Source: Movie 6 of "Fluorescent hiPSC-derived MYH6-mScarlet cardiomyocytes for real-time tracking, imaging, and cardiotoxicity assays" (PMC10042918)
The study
The authors use CRISPR-Cas9 to make a human induced pluripotent stem cell line with mScarlet knocked in at both copies of MYH6 (cardiac alpha-myosin heavy chain), so that cardiomyocytes derived from it are red. They test it for tracking live cells in culture, on biomaterials and under drugs.

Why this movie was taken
It is one of a set in which the reporter cardiomyocytes are filmed with one of five drugs known to have cardiac side effects, or with vehicle (separate movie). Here the drug is sorafenib, a multi-kinase inhibitor, at 60 µM (printed label). There is one panel, red mScarlet fluorescence only; cells without the reporter are not shown. mScarlet was linked to MYH6 through a 2A self-cleaving peptide, but much of it stays fused to the myosin. Time-lapse imaging used an automated incubator microscope (Nikon BioStation CT, 37 °C, 5% CO2). The printed clock runs from 0 to 120 hours; the frame interval is not stated. No scale bar is visible in the frames seen.

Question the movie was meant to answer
Do the shape, number and red fluorescence of the cardiomyocytes change during exposure to sorafenib, and if so when and how?

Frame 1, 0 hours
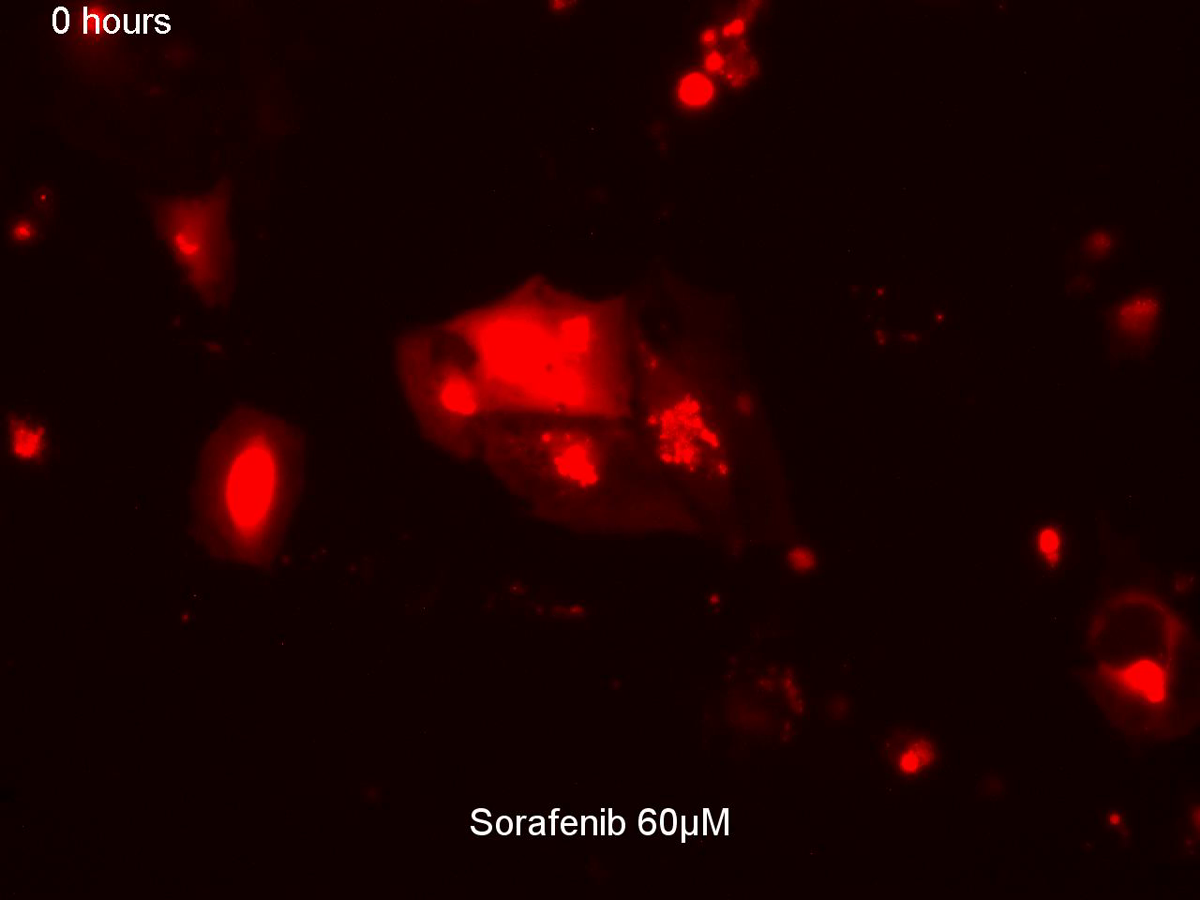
These are human cardiomyocytes grown from stem cells, which report their own identity: when the MYH6 promoter is active, the cell makes alpha-myosin heavy chain and mScarlet together. Fused mScarlet should follow the myosin into the contractile filaments, while mScarlet freed at the 2A site can spread through cytoplasm and nucleus. Because the protein lasts, brightness reflects past synthesis, degradation and membrane integrity as well as current transcription. Sorafenib blocks RAF and receptor tyrosine kinases such as VEGFR and PDGFR. In rat heart-derived H9c2 cells it also impairs mitochondrial respiration and, from about 10 µM in glucose medium, lowers ATP within 24 hours (PMC8878993), a serious threat to energy-hungry heart cells. The experiment asks whether these cells keep their shape and reporter at 60 µM, a high dose.

At the start, several cardiomyocytes are still attached and spread. A central group abuts along straight borders, and a lone cell nearby keeps a thin skirt around a bright, thick centre, probably its nuclear region. Reporter content varies widely: the brightest patch of the group is filled with mScarlet, saturated and lumpy enough to hold more than one cell, while its neighbours are dim with central clumps, perhaps lysosomes or protein aggregates. A cell off to one side surrounds a large dark vacuole-like space. Compact bright bodies elsewhere are probably rounded or dead cells and fragments, so some damage may predate any visible drug effect. Striations are not resolved.

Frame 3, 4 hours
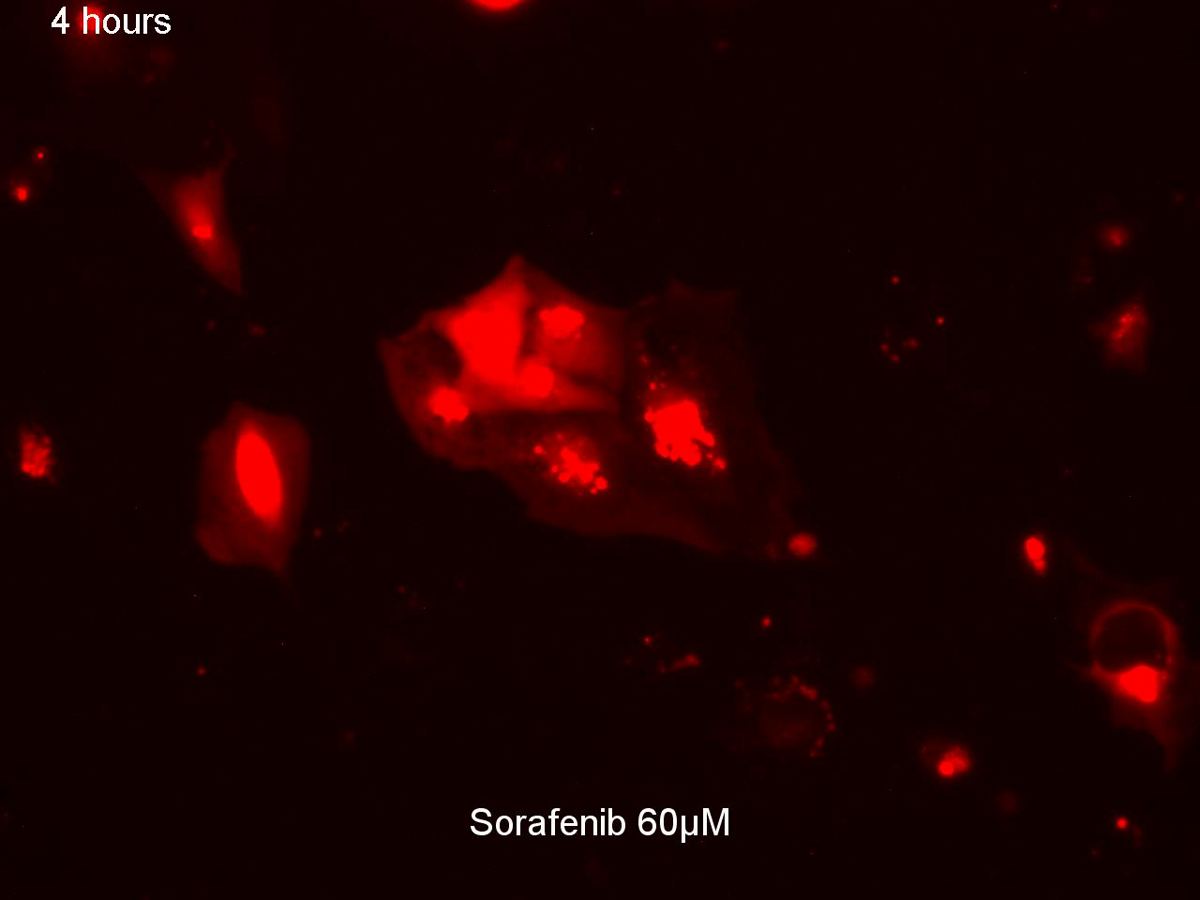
The attached cardiomyocytes survive the first four hours without visible loss, holding their footprints and their soluble mScarlet, so their membranes are probably intact. If sorafenib is already straining their mitochondria, that has not become collapse.

They are still remodelling. In the central group, the brightest patch resolves into separate cells: a strongly loaded cell drawn into a narrower polygon, beside dimmer ones with their own clumps, divided by a dark cleft. The loaded cell has probably contracted or shifted off its neighbours, although signal saturation could have hidden the boundaries before. In the cell below, the central clump loosens into separate granules, while the neighbour's clump gathers more tightly, as moving lysosomes or aggregates might. The lone cell's thick core narrows and tilts over a still-spread skirt.

The cluster of rounded bodies above the group is gone, probably loose dead cells drifting away. In the study's vehicle movie attached cells also shift their edges and clumps over these hours, so none of this can be assigned to the drug.

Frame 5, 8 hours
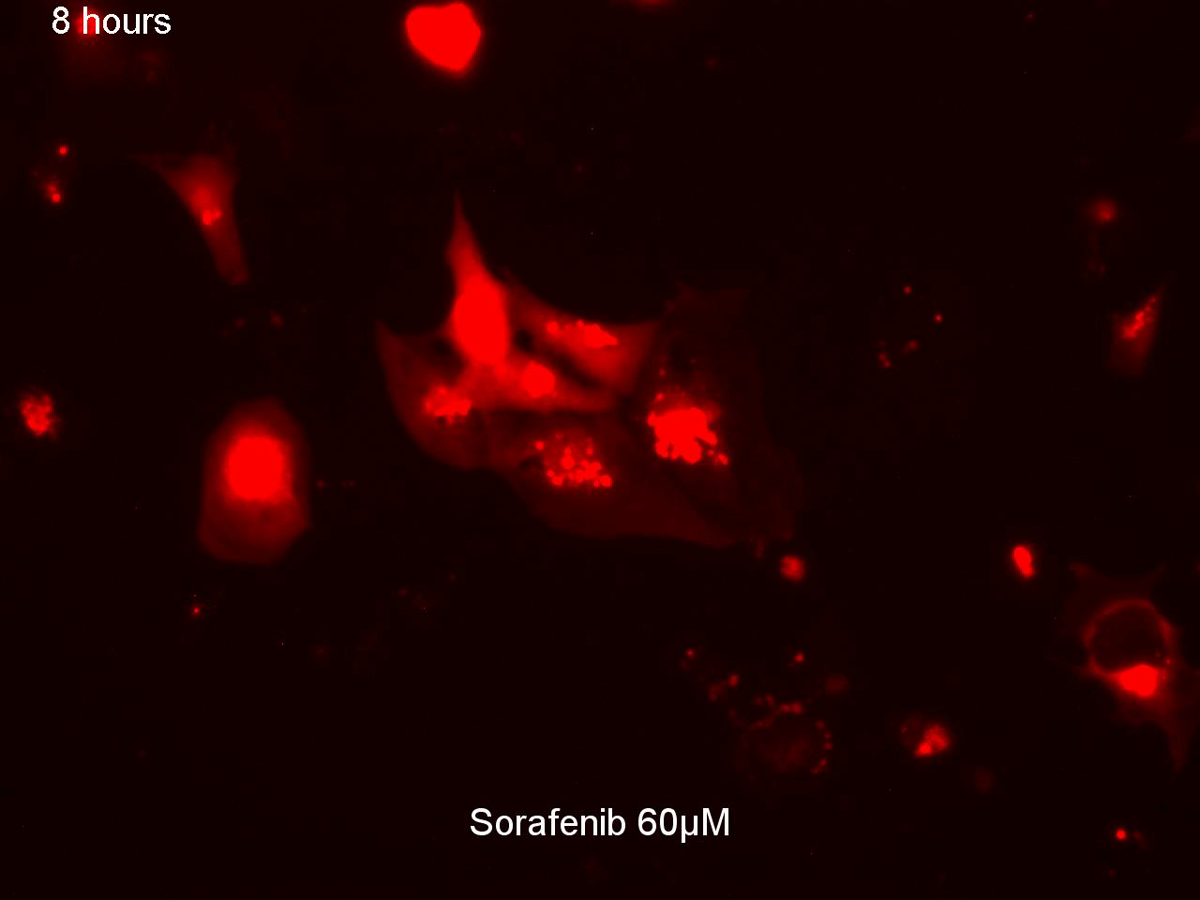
The most heavily loaded cardiomyocyte is giving up spread area and pulling into a spindle. Its body has thickened into an oval, and a tapered process now reaches beyond the group, so it is still anchored at its tip. The dimmer neighbour beside it has narrowed too, and dark gaps open between them. Actomyosin tension combined with weakening cell-cell or matrix adhesion would explain this, but so would ordinary motility. Both cells keep their diffuse mScarlet, which argues against membrane rupture.

In the lone cell, the narrow core has become broad and round while the skirt stays attached. Such a large change makes my nuclear reading doubtful; a thick cell body, or a second cell lying on top, fits better. Clumps in two of the group's cells break into granules, consistent with lysosomes or aggregates dispersing.

The large dim cell and the vacuolated one barely change, so the response is uneven. A compact, intensely labelled cell or body moves in from the edge, so it is not new reporter expression.

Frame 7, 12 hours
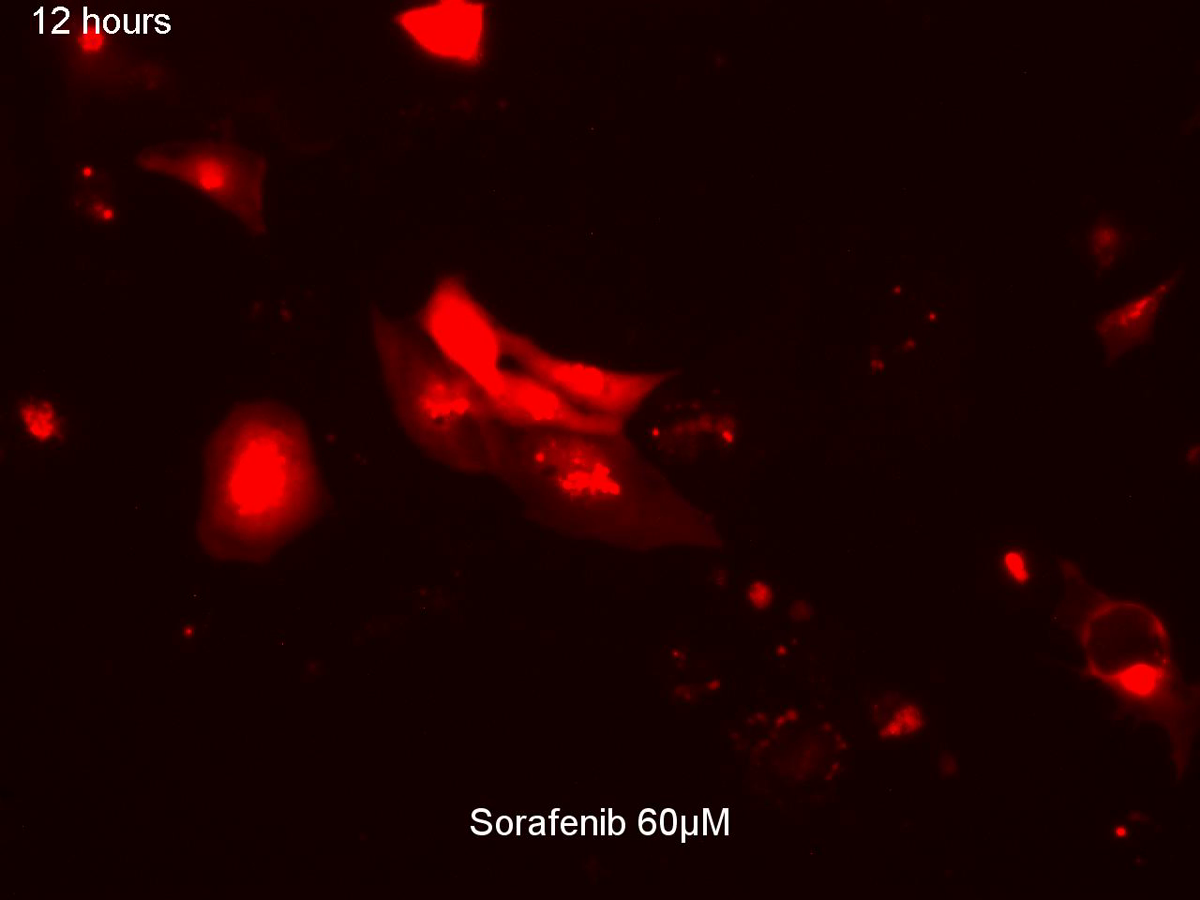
The central group loses a member: the large dim cardiomyocyte disappears within at most four hours, leaving a crescent of granules and a faint haze where its cell body lay. Its soluble mScarlet and nearly all of its bright clump vanish together. Membrane rupture alone should release the soluble protein but leave much of the clump, so the cell probably died and detached, shedding fragments; live detachment is also possible. Its steady outline at 8 hours was therefore no sign of resistance.

The most loaded cell has let go of its far anchor, pulling its long process into a blunt, thick body that stays joined to the group. The two dimmer cells beside it look thinner and brighter, as shrinking cells that retain mScarlet would, though new synthesis is possible. The cell below holds its area but now tapers to a free point.

The lone cell stays spread, while its core becomes ragged and granular. In the vehicle movie no clearly spread cell vanishes by 12 hours, so early sorafenib injury is possible, but one cell in one field does not establish it.

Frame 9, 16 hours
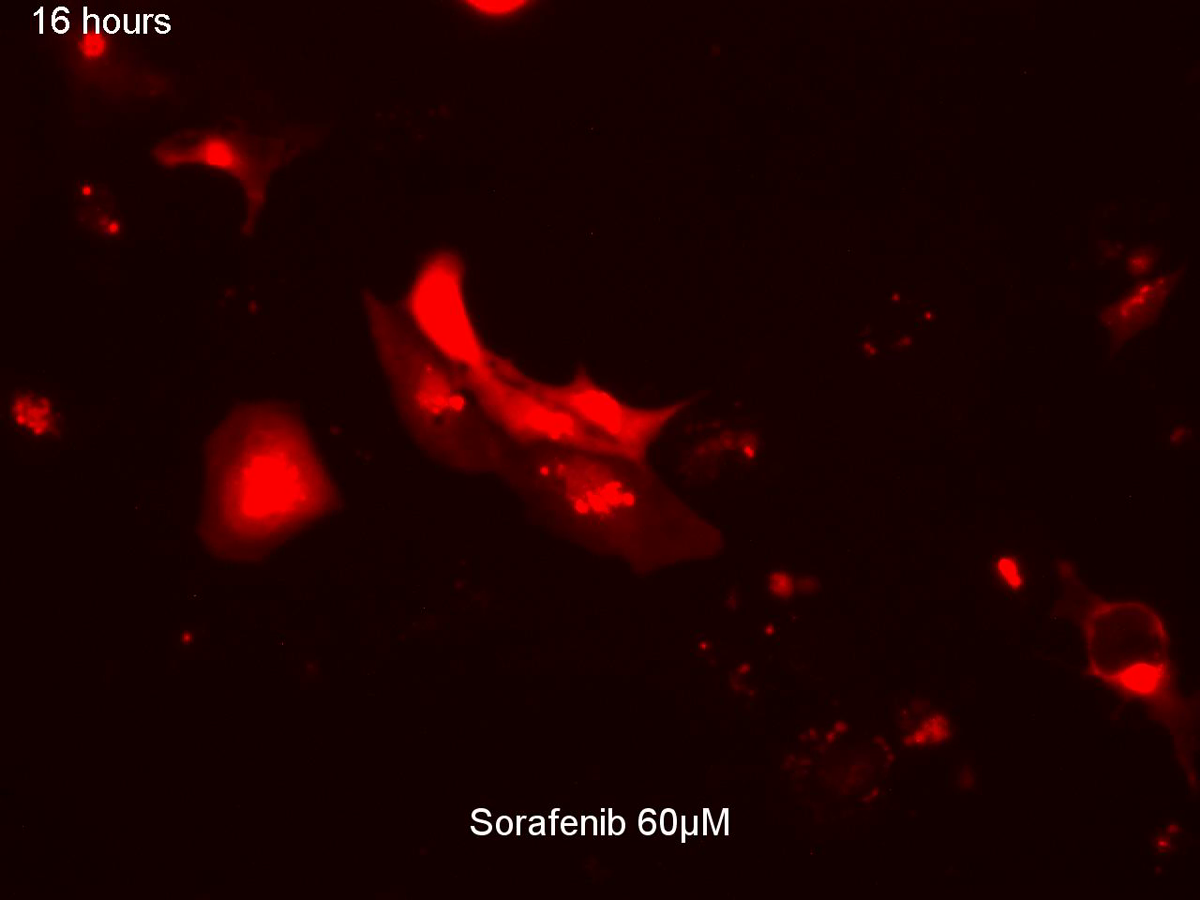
The remaining central cardiomyocytes are moving and re-spreading, with no new loss in the group, so the death at 12 hours has not started a rapid collapse. The most loaded cell stretches away from its neighbours, now drawn to a narrow neck that still joins them. The two cells beside it close much of the gap between them, and one raises a small spike. The cell below turns its free point into a broad edge. Such rearrangement needs working actin and ATP, so sorafenib has not yet exhausted these cells' energy; it also weakens my idea of steadily failing adhesion.

The lone cell pulls its skirt into corners, as tension between anchors would, and the small upper cell hollows its sides into thin arms. Both keep diffuse mScarlet. The bright cell at the edge mostly leaves the field, which is not evidence of death.

Below the group, scattered granules shift together while the vacuolated cell stays put, perhaps carried by dim or reporter-negative cells, though loose debris could also drift.

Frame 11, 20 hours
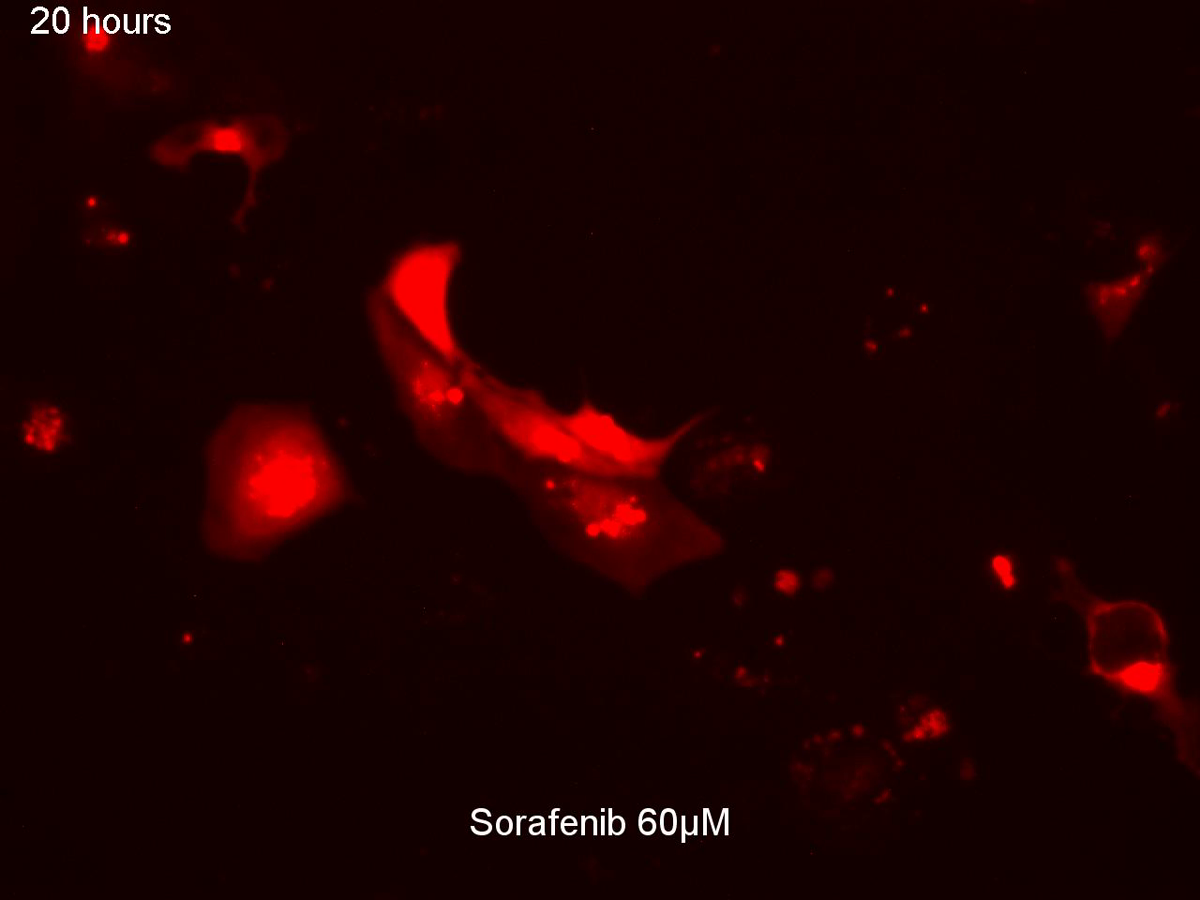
The surviving cardiomyocytes are still reshaping under tension, and none of the attached cells in view is lost. The most loaded cell spreads its blunt far end into a broad edge with a sharp corner, so it has probably made new anchors there. Its other end thins to a point at the former neck, where the bright link to its neighbours fades, and its flank now lies against the tip of the dim cell beside it. Its side and the two cells beyond form one smooth inward arc, as a contracting group held at a few anchors would, though an unseen reporter-negative cell could also fill that space.

The small upper cell draws one arm into a thin, uneven strand, probably a retracting process. The lone cell keeps its skirt, but separate granules now ring its core, suggesting vesicles or aggregates packed around the nucleus and weakening my idea of a second cell on top. Lysosomal stress from sorafenib could contribute, but cells in the vehicle movie carry granules and bright clumps from its start, so granules alone are not a drug effect. Diffuse mScarlet persists, so membranes are probably still intact.

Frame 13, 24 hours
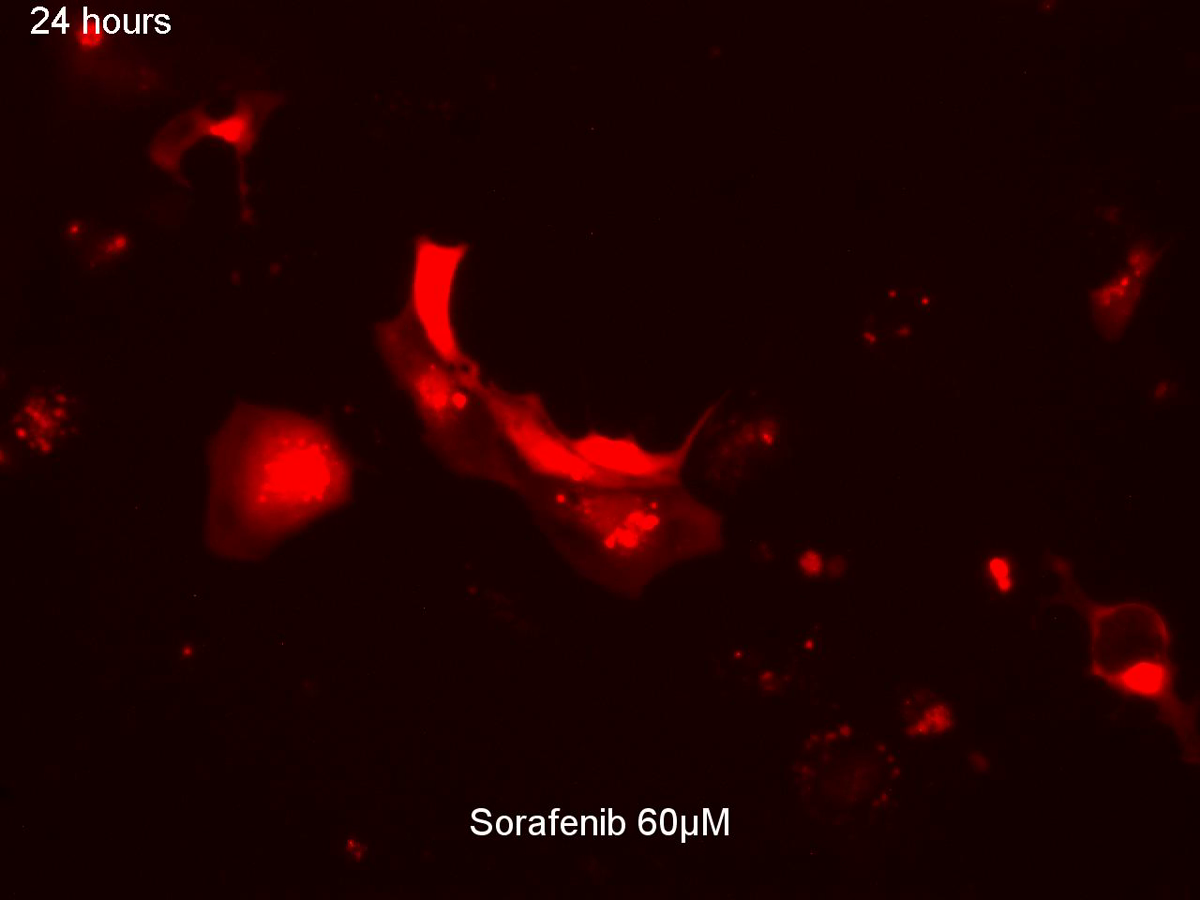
At one day the attached cardiomyocytes remain present and motile, and none in view is lost. The most loaded cell narrows into a column whose far end is cut square between two sharp corners with an inward-curved edge, as actomyosin tension between two anchors would produce. This supports the new adhesions I proposed at 20 hours. Its dim neighbour no longer extends along its flank, and its freed end draws out to a corner. At their meeting point, small dark gaps ringed by mScarlet suggest thin tethers, or perhaps vacuoles, as the contact remodels.

The lone cell's granule-ringed core moves toward the side facing the group, where the cell's point has rounded off; the rest of the skirt holds. The small upper cell's strand becomes thinner and beaded, fitting retraction.

Below the group, granules again travel together in a fixed pattern while others nearby stay put, favouring transport by a dim or unlabelled cell over drifting debris. Sorafenib has therefore not stopped movement, and diffuse mScarlet still argues against general membrane failure.

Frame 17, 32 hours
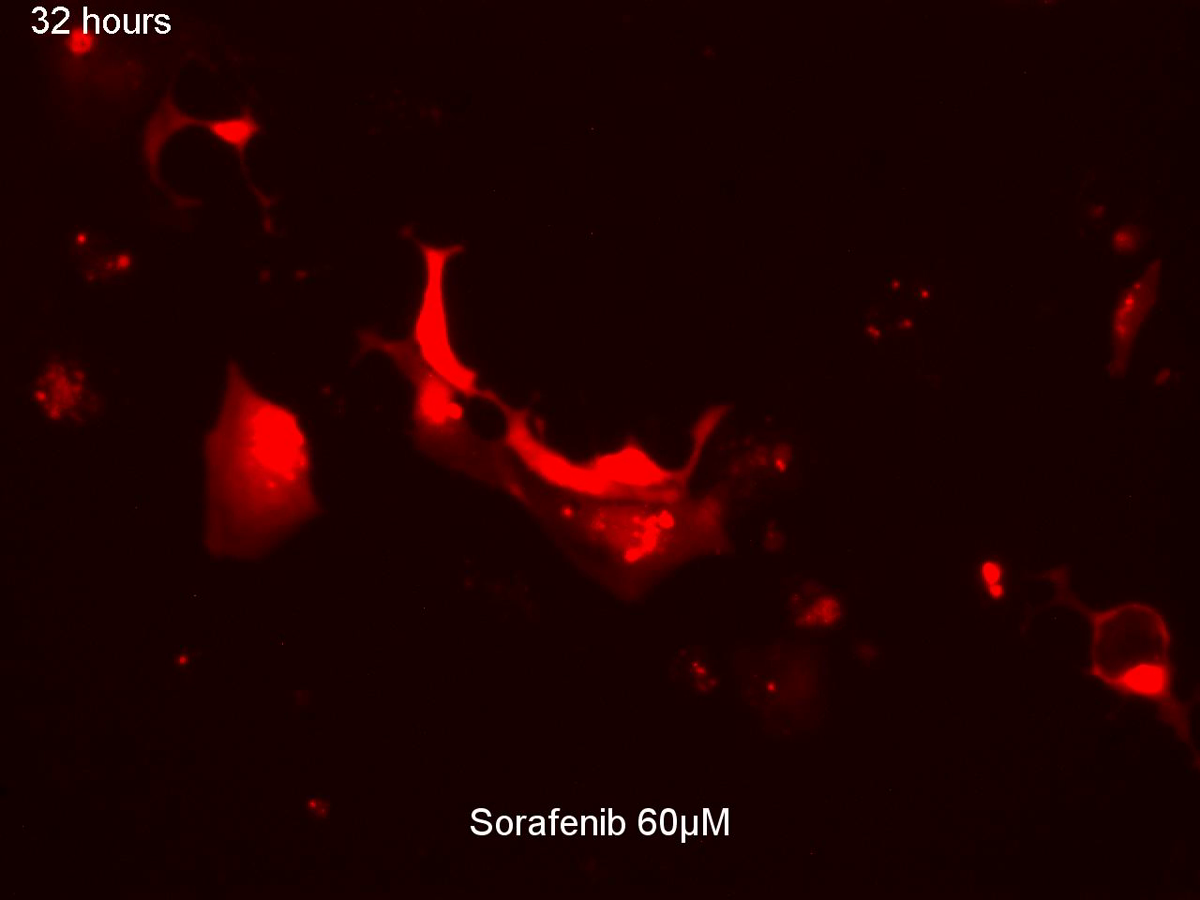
The attached cells of the central group and the lone cell are thinning and pulling inward without dying: none of them is lost by 32 hours, and diffuse mScarlet persists. The most loaded cell narrows to a waist behind its two-cornered end, as tension between fixed anchors would produce, while its near end slides along the dim neighbour. That neighbour shrinks its free edge to a thin, branched process, consistent with retraction between remaining adhesions. The vacuolated cell, too, keeps drawing its spread margin into thin branched processes.

At the group's meeting point, the small ringed gaps are gone by 28 hours, but a new narrow opening has appeared just below them, and by 32 it has grown several-fold into a round hole spanned by a thin bridge. An opening between cells under tension, a vacuole, or an unlabelled cell pressing in could each explain it.

The lone cell changes mainly after 28 hours, withdrawing its group-facing skirt and drawing a point elsewhere; its granular core now sits at that edge. Below the group, a faint cell keeps a ring of granules around its centre through 28 hours, then by 32 is a broader, featureless haze without the ring. Rounding up, perhaps an early death, would fit, though a change of focus could look similar.

